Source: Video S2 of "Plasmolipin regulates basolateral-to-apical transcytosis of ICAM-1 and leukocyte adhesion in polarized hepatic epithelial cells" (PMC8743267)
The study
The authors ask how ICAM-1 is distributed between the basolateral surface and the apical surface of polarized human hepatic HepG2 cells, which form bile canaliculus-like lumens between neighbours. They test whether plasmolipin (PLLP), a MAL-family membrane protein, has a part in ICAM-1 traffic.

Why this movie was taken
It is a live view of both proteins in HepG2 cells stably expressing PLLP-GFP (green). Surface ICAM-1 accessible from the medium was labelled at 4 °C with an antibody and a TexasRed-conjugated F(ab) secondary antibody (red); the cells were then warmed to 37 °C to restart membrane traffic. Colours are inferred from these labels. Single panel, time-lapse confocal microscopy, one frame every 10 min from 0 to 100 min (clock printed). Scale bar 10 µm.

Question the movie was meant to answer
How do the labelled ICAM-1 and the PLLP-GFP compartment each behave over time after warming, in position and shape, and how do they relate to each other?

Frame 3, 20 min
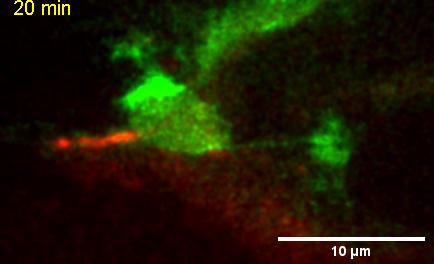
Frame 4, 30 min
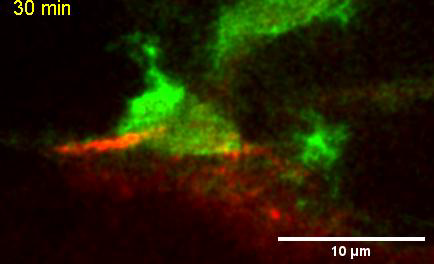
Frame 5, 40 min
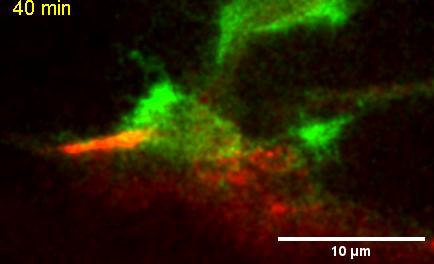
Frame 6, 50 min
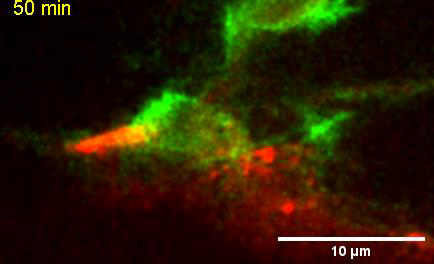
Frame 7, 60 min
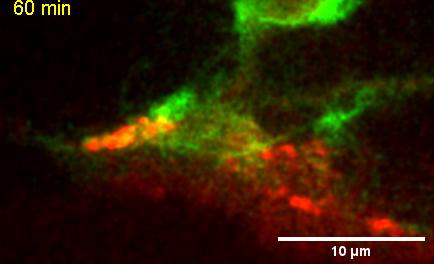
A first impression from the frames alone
PLLP may come to ICAM-1: the cap shrinks while the adjoining ICAM-1 band gains PLLP. Seen: the dense PLLP cap is largest at 20-30 min, thins to a flank band by 50 min, is small at 60 min and is only a fringe by 70-100 min. Over the same period the adjoining inner half of the ICAM-1 band becomes strongly mixed, most clearly at 80-90 min, without advancing much. The usual expectation is ICAM-1 cargo travelling into a fixed PLLP compartment. Here the place of overlap is the old contact, and the PLLP side changes more. Inference: subapical PLLP membranes may be recruited to, or fuse at, an ICAM-1-rich site next to the lumen. A focus change that hides the cap while stacking the two signals remains a serious alternative.

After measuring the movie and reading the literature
Focus shift can explain the shrinking PLLP cap
In this single movie the green PLLP cap seems to shrink into the red ICAM-1 band while the imaged depth is changing; once the view settles, the PLLP patch stays about the same and red signal grows over it.

The deciding test, PLLP summed over depth in a z-stack, cannot be run on these files, and only one cap in one movie can be counted. Within that limit, the proposed reading (PLLP membrane leaves its cap beside the lumen and joins an ICAM-1-rich contact) is not supported.

The description is partly right. The dense cap is largest at 30 min (2258 px) and falls to 976 px at 60 min, while green in the inner half of the ICAM-1 band rises from 11 to 144. But from 60 to 100 min the bright cap stays at 976-1184 px and hardly moves. It becomes a 'fringe' because red covers it: 36% of it at 60 min, 86% at 100 min. A lower threshold does show some loss (2308 to 1909 px).

Depth best explains the early change. Fig. 3e shows that Videos S1 and S2 come from one field, labelled top and bottom stack. In their overlap, green fine texture at equal times is nearly unrelated at 0-30 min (0.11-0.20, 4 of 4 frames), partly related at 40-50 min, and essentially shared at 60-100 min (0.75-0.86, 5 of 5), above neighbouring-time controls of 0.47-0.60. The lumen of the top section enters S2 between 10 and 50 min. The star-shaped PLLP patch that seems to be born at 10-20 min is already in the top section at 0 min, where the contact is brighter and the main cap nearly absent. A plane moving towards that section predicts a shrinking cap, a growing band and new PLLP structures. That depth changed is seen; that it explains most of the cap loss is inferred; whether it was drift or slice choice is untested.

Some results went against this or limit it. The change is gradual; red self-correlation shows no settling at 60 min; and S1's own lower-left corner changes as well, so it is not a fixed reference. The lumen also elongates, so real remodelling may contribute.

After 60 min, cap plus band green is flat and red grows over a stationary patch. This suits ICAM-1 building up at PLLP, the paper's own view, but red rises elsewhere too, so I hold it only at even odds.

The paper already reports rising overlap and a reorganizing PLLP compartment with protrusions, not cap-to-band transfer. What remains is a caution for this pair of movies: cap loss, and probably the birth of the right-hand patch, should not be read as traffic without the z-stack. By eye, the Fig. 3e panel labelled 60 min matches the movie frame stamped 80 min.

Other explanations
1. PLLP recruited to or fused at the ICAM-1 site: 0.1 as the main cause. For: green in the band rises (11 to 176), and still by 22% from 60 to 80 min before easing to 159. Against: most of the rise falls in the period of depth change; cap plus band green is flat at 60-100 min (321, 330, 349, 296, 312 thousand). Not excluded before 60 min.
2. Real tilting or flattening of the lumen, carrying cap and contact together: about 0.25 as a contributor. For: the lumen elongates at 10-40 min. Against: the distant lumen and the star patch change at the same time.
3. GFP bleaching: <0.05; the upper lumen brightens while the cap dims.
4. Green bleed into red or chroma mixing: minor; the bright cap has red of only 20-31 at 0-20 min.
5. Red bleed into green: unlikely; red clusters on the right have little green.

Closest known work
PMC8743267 (source paper, opened) is the nearest: same experiment, rising overlap, dynamic PLLP compartment. What is left as new is only the caution about depth in Videos S1 and S2.
PMC7072722 (MAL2 in hepatoma cells, passages read): MAL2 in transcytosis and actin-based surface protrusions; no live ICAM-1/PLLP encounter.
PMC11006420 (abstract opening only): ICAM-1 and canalicular actomyosin; not PLLP recruitment.
PMC2173496 (MAL2 in HepG2 transcytosis): tried but not available; a lead only.

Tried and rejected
Cap and band segmentation with relative and fixed thresholds. Green budget (cap lost, band gained) was rejected as evidence of transfer because the growing red mask re-labels cap pixels as band. Bleaching was rejected because the upper lumen brightens. Smoothed correlation alone was not enough (false offsets in early frames), so fine texture with neighbouring-time controls was used. Red self-correlation was tried as a sign of settling and did not show it at 60 min. Searches gave no live study of PLLP recruitment to ICAM-1.

